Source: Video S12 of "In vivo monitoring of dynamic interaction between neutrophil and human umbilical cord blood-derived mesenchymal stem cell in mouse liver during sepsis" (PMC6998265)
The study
The authors inject human umbilical cord blood-derived mesenchymal stem cells (hUCB-MSCs) into a tail vein of mice, give lipopolysaccharide (LPS) 24 h later to induce sepsis, and use two-photon intravital imaging of the liver in living, anaesthetised mice to follow host cells and the injected cells.

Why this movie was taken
It looks at host cells other than neutrophils, in the liver of a CX3CR1-GFP+/- mouse. Green is GFP in CX3CR1+ cells, which the authors identify as resident hepatic stellate cells; red is CellTracker CMTPX, loaded into the hUCB-MSCs before injection. The cyan-white spots are not explained for this movie; blue is second harmonic generation (collagen) in a related figure. The text places it in the hUCB-MSC + LPS condition (0.5 mg/kg LPS), about 30 h after the cells and 6 h after LPS; the caption does not state this. Single panel; the printed clock runs from 0 to 51 min, about one frame per minute. Scale bar 20 µm.

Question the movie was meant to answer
How do the shape and position of a GFP-positive cell near red-labelled cells behave over time?

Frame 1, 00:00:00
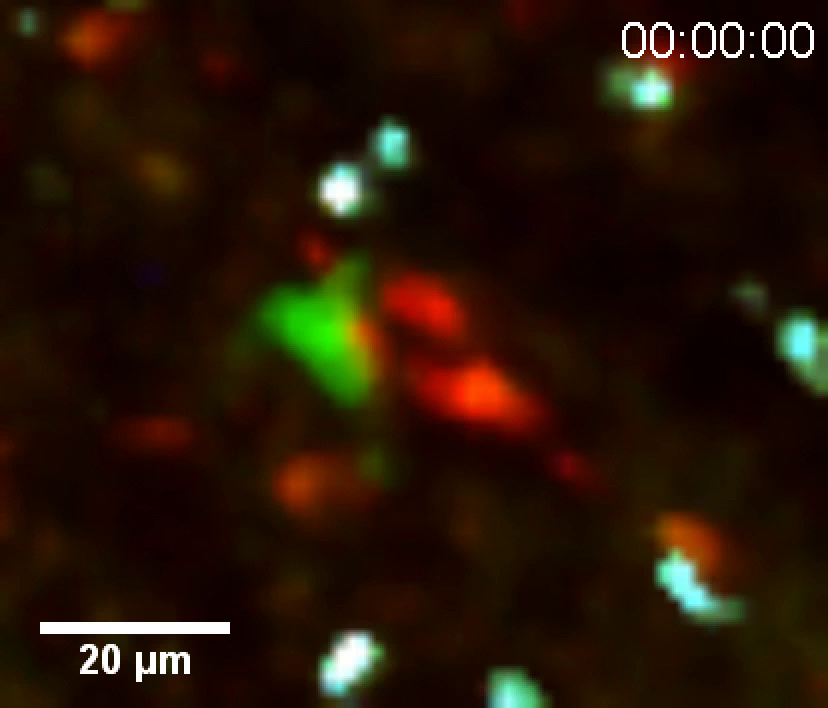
In this living mouse liver, blood percolates through sinusoids lined by fenestrated endothelium, with macrophages inside them and stellate cells in the narrow space between endothelium and hepatocytes. LPS, probably given about 6 h earlier, activates TLR4-bearing cells and turns this bed inflammatory; the same site appears in the authors' wider hUCB-MSC plus LPS recording. Injected MSCs are large and lodge in capillaries. In another study of mouse MSCs, label had moved to the liver by 24 h but no viable MSC could be recovered there [PMC3458305], so CMTPX may mark whole MSCs, debris, or host phagocytes that took up the dye. The movie asks whether a CX3CR1-GFP cell stays put or reshapes beside this label. The authors call it a stellate cell, but in liver CX3CR1 is reported on monocytes, macrophages and dendritic cells [PMC10945343], so its behaviour bears on its identity.

At the start, the GFP cell is a compact wedge about 15 µm long, already polarised: a short, dimmer extension points up between the labelled bodies, a very faint process curves from the opposite corner, and a small, dim GFP spot lies beyond its lower tip. CMTPX-labelled bodies, roughly 9 and 12 µm long, lie beside it, perhaps along a sinusoid. CMTPX signal overlaps the GFP cell's near edge, suggesting close contact, though early uptake or blur in depth could look the same. The unexplained bright spots may be autofluorescent deposits.

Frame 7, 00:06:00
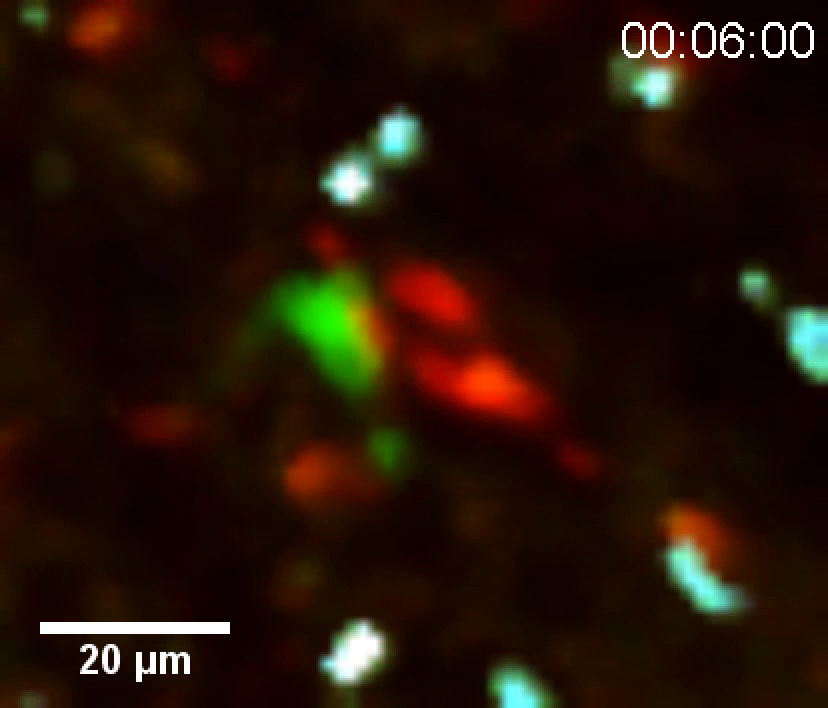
The GFP cell stays anchored but remodels its edge, as cells do when actin pushes out one part of the membrane while another is drawn in. Its body holds its place beside the CMTPX-labelled bodies. The short dim extension on the side facing them has shrunk into the body by 2-3 µm, while the faint, curved process at the opposite corner, present from the start, brightens and reaches about 1 µm further by 5-6 min. This suggests probing rather than crawling, which either a stellate cell or a tissue macrophage could do.

The separate GFP spot beyond the cell's lower tip grows to about 5 µm across and roughly doubles in brightness by 6 min, with a brief flare at 2 min, when a very faint strand seems to run up from it toward the tip. It could be the end of a process whose link lies mostly out of plane, or part of a second cell; a small focus shift could also brighten it.

The CMTPX bodies keep their shape and spacing, as lodged cells or fragments would. The overlap with the GFP cell persists without visible internalisation, which favours stable close apposition over rapid engulfment.

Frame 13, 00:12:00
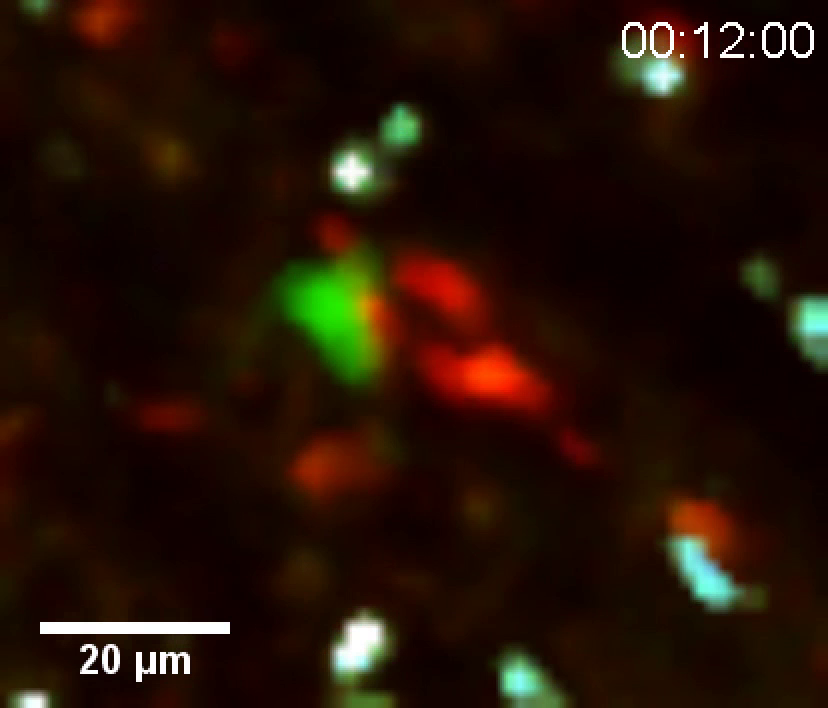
The GFP cell keeps its body in place and keeps probing, now toward the CMTPX-labelled bodies again. The dim corner that had shrunk by 6 min lengthens from about 9 min, slipping between two labelled bodies and reaching roughly 4 µm further by 10-11 min, then is mostly gone at 12 min. The opposite, curved process also fades and shortens by 12 min. Such minute-scale extension and withdrawal probably reflects local actin growth and collapse without the lasting polarity needed to crawl. The earlier retraction was therefore not a lasting turn away from the labelled bodies.

The separate GFP spot fades almost completely from 7 to 12 min. A withdrawn process or a passing part of another cell could do this, but unrelated bright spots also dim, so a depth shift may contribute to this and to the faint tips.

The CMTPX bodies keep their shapes and spacing, and the strip at the GFP cell's edge stays peripheral, still favouring contact over engulfment.

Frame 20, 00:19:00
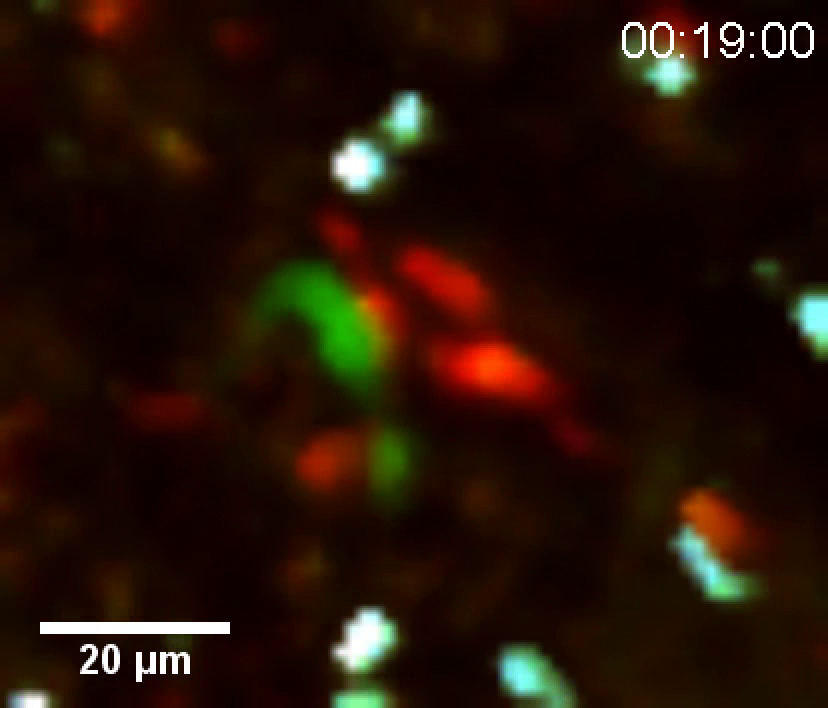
The GFP cell changes from probing to stretching, moving cytoplasm out of its compact body into two opposed arms while its middle stays against the CMTPX-labelled bodies. A dim stub of the corner facing them lasts until 14 min and is gone by 16 min. From about 14 min the far corner widens into a curved arm, bending the wedge into an arch by 19 min.

The separate GFP spot returns faintly at 13-15 min, then stretches away from the body: a slender process about 7 µm long at 17 min and 10-12 µm at 18 min, joined to the cell's lower tip by a thin strand. By 19 min it has already gathered into a shorter, brighter lobe of 8-9 µm. The strand favours a process of the same cell over a passing neighbour. So does the signal: the body loses about a fifth of its GFP over this interval, and the lower process gains about two thirds of that amount. Other GFP cells in the authors' wider view of this site barely dim, so bleaching is a poor explanation, although a process tilting into the plane could add to the gain.

GFP over the CMTPX strip roughly halves while the strip's own signal hardly changes. The cell is thus withdrawing from over the label, which further weakens engulfment. The labelled bodies stay lodged, so the reshaping is the host cell's own.

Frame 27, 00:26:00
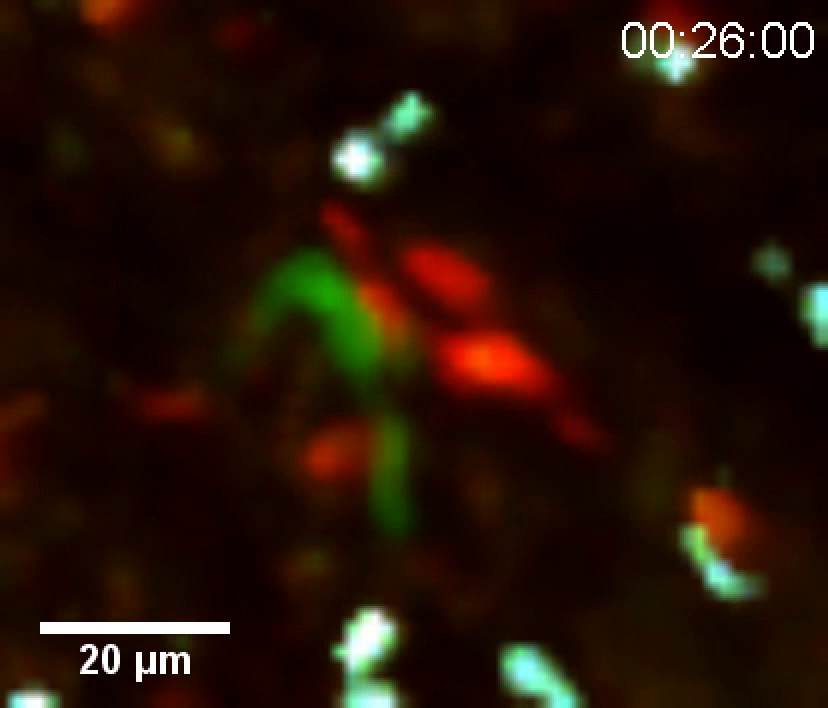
The GFP cell keeps stretching without leaving its site, feeding its lower process while its body thins. The body holds its arch against the CMTPX strip but becomes narrower and dimmer by 26 min. The lower process lengthens from about 9 to 13 µm and slims, passing close beside a small CMTPX-labelled body. Its growth is uneven: a thin tail appears at 22 min, is shorter and fainter at 24 min, then extends again at 25-26 min, as a tip would if actin-driven advance alternated with withdrawal.

A dim link to the body recurs through much of the interval, strengthening the one-cell reading, although a narrow dark gap at 26 min leaves it unproven. If it is one cell, it now spans over 30 µm, a shape that a stellate cell or a ramified macrophage could take.

A faint GFP bulge toward the labelled bodies appears at 26 min, perhaps a new probe. Those bodies stay lodged and unengulfed.

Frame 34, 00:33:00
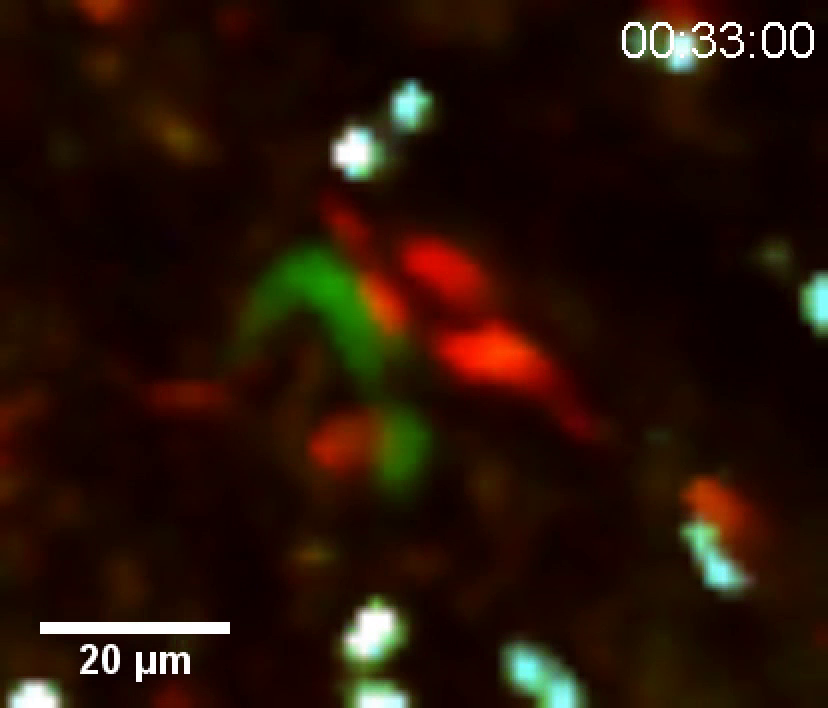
The GFP cell stops lengthening its lower process and draws it into a shorter, thicker lobe, while its arched body stays against the CMTPX strip. From 27 to 30 min the process's tip pulls back while its upper end holds its place. By 33 min the lobe is 10-11 µm long and 6-7 µm wide, compared with the slimmer 13 µm process before. Its total GFP signal changes little, so cytoplasm is gathered rather than lost, probably by actomyosin contraction. The earlier stretch was therefore reversible rather than the start of crawling.

The far arm meanwhile reaches 1-2 µm further from the labelled bodies. The bulge that appeared at 26 min persists beside the lower end of the CMTPX strip, points toward the larger labelled body most clearly at 32 min, and fades at 33 min. This makes it another probe lasting several minutes, like the early corner extension, rather than a new arm.

The lobe now lies flush against a small CMTPX-labelled body, which keeps its size and is not enclosed. This could be contact, but touching in projection does not prove it. A faint strand to the main body comes and goes, so a second cell rounding up remains possible. The labelled bodies stay lodged.

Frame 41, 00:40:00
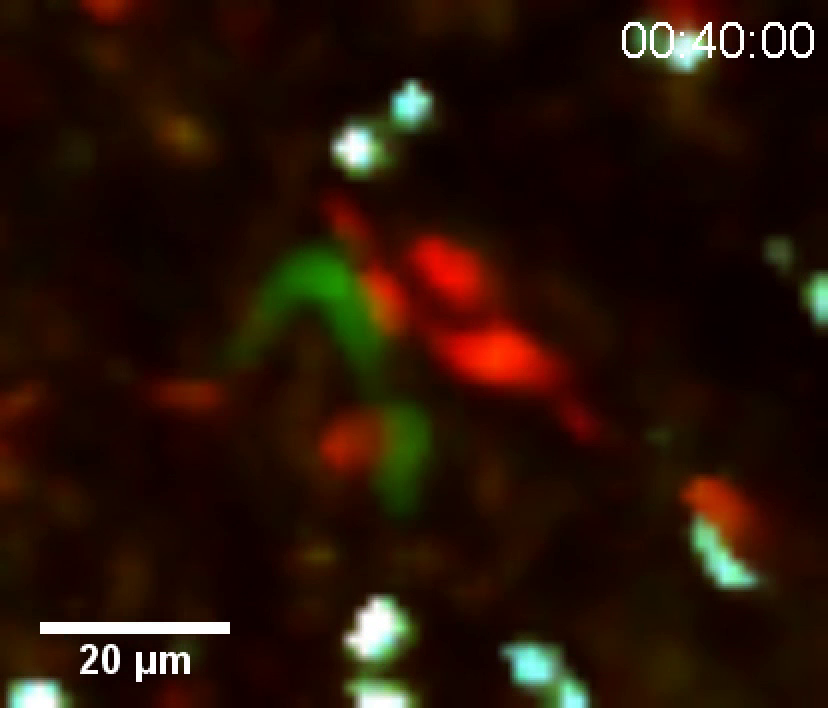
The GFP cell mostly holds its spread shape, and its lower lobe begins to extend again. The lobe stays compact until about 36 min, then tapers at its free end and reaches 12-13 µm by 40 min, up from 10-11 µm. Its upper end stays beside the small CMTPX-labelled body, so this looks like a tip advancing from a fixed base. Another extension along the path already used suggests repeated local protrusion, perhaps guided by a sinusoid wall or matrix, rather than committed migration.

The arched body and far arm barely change shape, which probably means that adhesion or confinement holds them while the lower process remodels. A faint GFP bridge narrows the gap between body and lobe at several times, again favouring one cell without proving it.

The CMTPX strip remains at the arch's edge and the larger labelled bodies stay lodged. The small body is less fixed: relative to the larger ones it has crept about 2.5 µm toward the lobe since the start, only a fraction of a micrometre of that since 33 min. The lobe may be drawing it in, or the tissue may be deforming slightly. Over 40 min of apparent contact, no engulfment is visible, though small transferred fragments could escape detection at this resolution.

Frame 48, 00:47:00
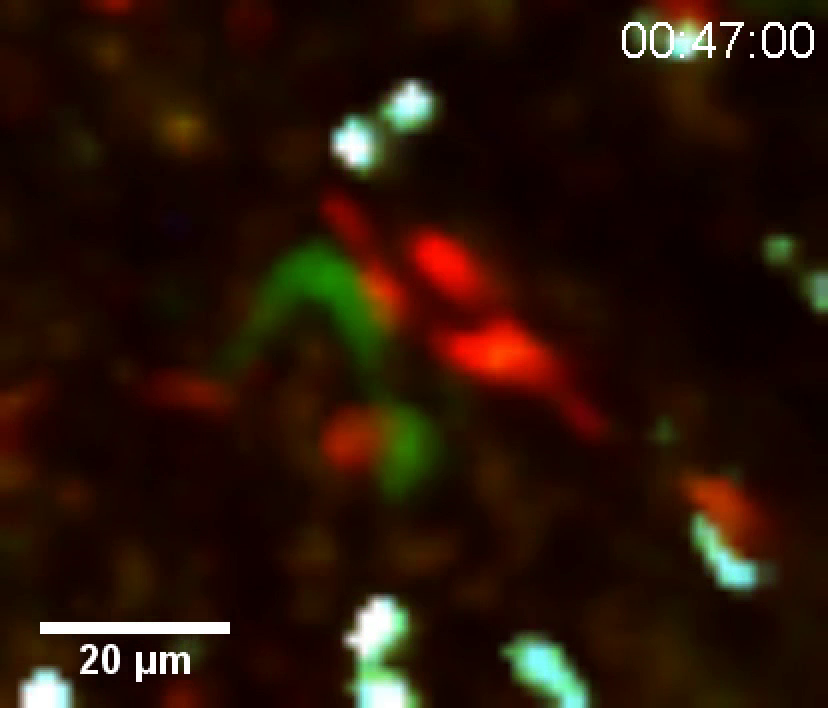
The GFP cell again fails to turn a protrusion into movement: its lower lobe stops extending and rounds up, while the arched body and far arm hold their shape. The tapered tip seen at 40 min starts drawing back by 42 min, and by 44-46 min the lobe is compact, about 10 µm long and 6-7 µm wide. Its total GFP signal does not fall as it shortens, so cytoplasm is probably being pulled back from the tip rather than lost, as cortical contraction would do. This further cycle of extension and withdrawal strengthens the case for local, reversible remodelling from a fixed base.

The lobe's upper end stays beside the small CMTPX-labelled body, which holds its position over this interval and is not enclosed. That body has become a little shorter and rounder, about 7 by 6 µm. A faint GFP strand still nearly joins lobe and arch, so one cell remains likely but unproven.

Very faint GFP signal flickers near the larger labelled body at 45-46 min, too weak to call a new probe. The larger labelled bodies stay lodged, and engulfment is still not seen.

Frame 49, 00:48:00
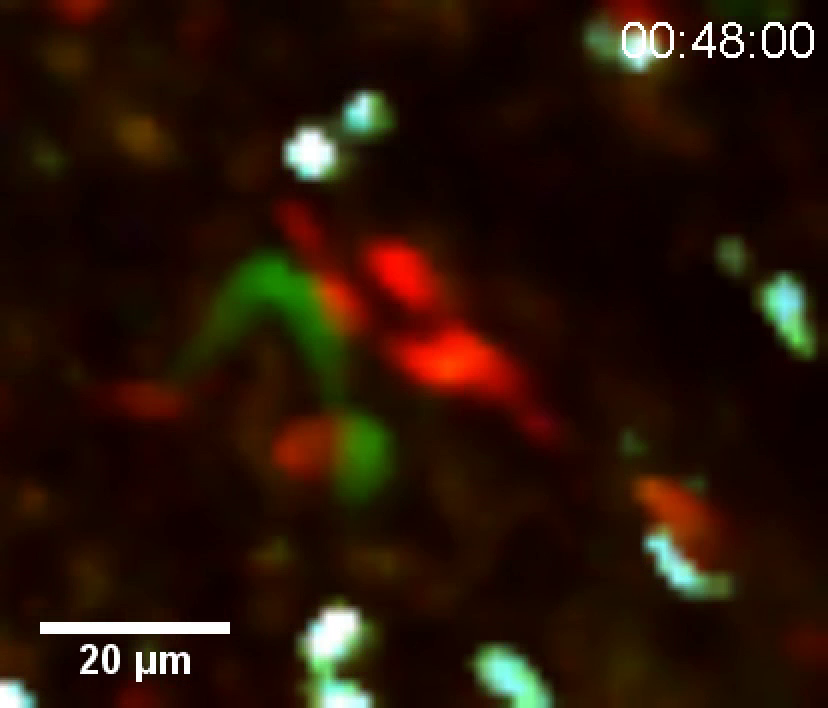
The GFP cell keeps its shape and its place among its neighbours; the liver itself has moved. Over this minute the cell, the CMTPX-labelled bodies and the unrelated bright spots all shift together by about 5 µm, and the authors' wider view of this site shifts as a whole. A slow common drift, also about 5 µm in total, had already carried everything along over the previous 47 min. Both are probably tissue displacement in the living animal, from breathing, gut movement or slippage, and must not be read as migration. The shared shift fits cells and labelled bodies held within the same tissue, but one brief displacement cannot test how firmly they are attached.

Relative to those neighbours, the arch still lies along the CMTPX strip and the far arm stays extended. The lower lobe remains rounded, about 10-11 µm long and 6-7 µm wide, so the retraction seen by 44-46 min has not yet given way to another extension. It still abuts the small labelled body without enclosing it. The faint GFP strand again nearly bridges arch and lobe, leaving one cell likely but unproven.

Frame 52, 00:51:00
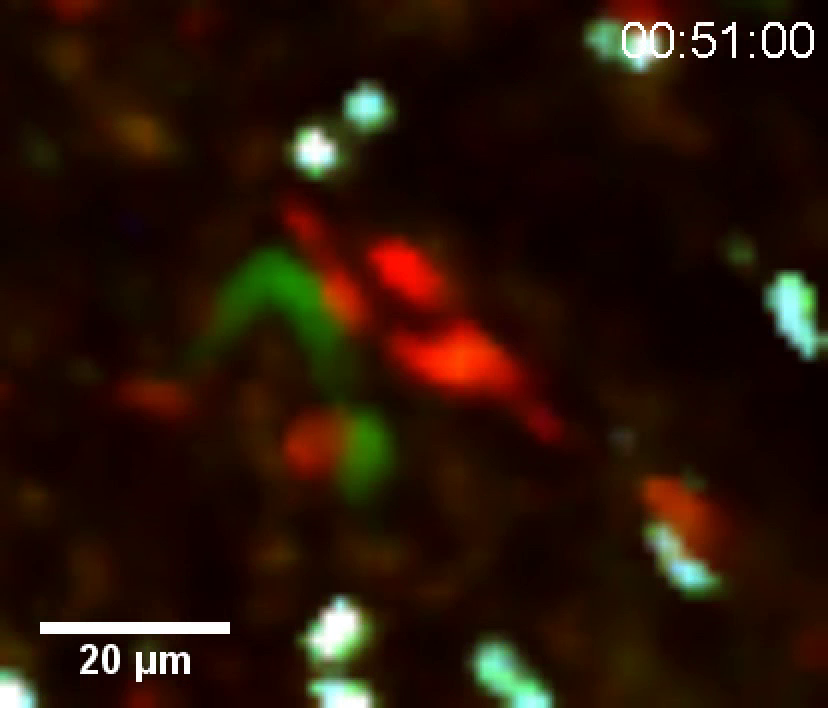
The GFP cell ends the movie in a quiet, spread state, holding its arch against the CMTPX strip without starting another extension. Its lower lobe stays about 10-11 µm long and 6-7 µm wide beside the small labelled body. The faint strand to the arch dims by 51 min, no more than it has flickered before, so one cell remains likely but unproven.

The tissue shift at 48 min does not reverse, and less than 1 µm of shared drift follows. This favours slippage or settling of the liver over a single breath.

Over 51 min a compact cell of about 15 µm becomes an arch plus lobe tracing roughly 40 µm, if all one cell, with repeated local protrusion and withdrawal but no net migration. In other mouse livers, CX3CR1-GFP cells in the tissue likewise keep their cell bodies still while processes extend and retract, in normal and fibrotic liver alike [PMC10945343]. That makes surveillance by an anchored macrophage-like cell plausible, though motion alone cannot exclude a stellate cell. The larger MSC-derived bodies stay lodged and none is engulfed; the small one has crept almost 3 µm toward the lobe since the start. Most other GFP cells in the authors' wider view of this site also stay put, and a few change shape as much. This movie alone cannot show that MSC material or LPS drove the reshaping.

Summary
In the liver, resident cells monitor sinusoids by extending and withdrawing processes, driven by actin and contraction in other motile cells. Here a CX3CR1-GFP cell does this beside lodged CMTPX-labelled bodies, probably MSCs, their fragments or dye taken up by host cells, in a liver inflamed by LPS (the site lies within the authors' wider hUCB-MSC plus LPS recording). At 0 min it is a compact wedge about 15 µm long. Until 12 min it probes, with short extensions appearing and shrinking within minutes. From about 14 to 26 min it spreads: a far arm bends the body into an arch, the body dims, and a lower GFP process flares briefly to over 10 µm at 18 min, then reaches about 13 µm by 26 min. Much of the lost signal reappears in this process, as cytoplasm flowing into it would do. The process shortens into a lobe by 33 min, extends again by 40 min and rounds up by 44-46 min, while the arch persists. A common tissue shift of about 5 µm at 48 min is not migration. The cell ends at 51 min spread but in place, with no engulfment seen.

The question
The movie answers this partly. The GFP cell changes shape strongly but holds its position beside the labelled bodies: compare the wedge at 0 and 12 min with the arch at 33, 47 and 51 min. Measured against neighbouring landmarks, the centre of its body moves only about 2 µm, as expected from the new arm, and both the slow drift before 47 min and the jump at 48 min move everything together. Whether the lower lobe belongs to the same cell is likely but unproven, because the bridge is faint and intermittent. In the authors' movies of cells said to have engulfed MSCs, CMTPX lies within the GFP outline; here it stays at the edge. The movie cannot establish stellate identity, membrane contact or an MSC effect. Most other GFP cells in the wider view also hold their place, and a few reshape as much as this one, so reshaping is not unique to it.

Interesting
First, the lower process extends and retracts repeatedly along one path: briefly at 16-19 min, then at 19-33 and 36-46 min. Matrix or a sinusoid wall may guide it. I am fairly sure of the later two cycles, less of the cause; z-stacks with labelled endothelium and an actin reporter would test it.

Second, the small CMTPX-labelled body beside the lobe creeps almost 3 µm toward it over the movie, while the larger bodies move less than 1 µm. It lengthens from about 7 to 8.5 µm by 26-30 min, then rounds to about 7 by 6 µm, a slow change that minute-to-minute comparison missed. The GFP cell might be pulling on it, or the body may be a living cell shifting by itself; local tissue deformation or a change in depth could also explain it, since a thin labelled body farther out shifts a little the same way. I am fairly sure of the movement, unsure of its cause. Membrane-labelled MSCs and a nuclear or lysosomal marker could distinguish these.

Third, the GFP cell goes from brief probes to a lasting arch with a still cell body. CX3CR1-GFP cells in other mouse livers behave this way in the tissue [PMC10945343], as a macrophage surveying its surroundings would, although stellate cells also have long processes. I am sure of the change, unsure of identity. Staining the same site for F4/80, CLEC4F and desmin would help.

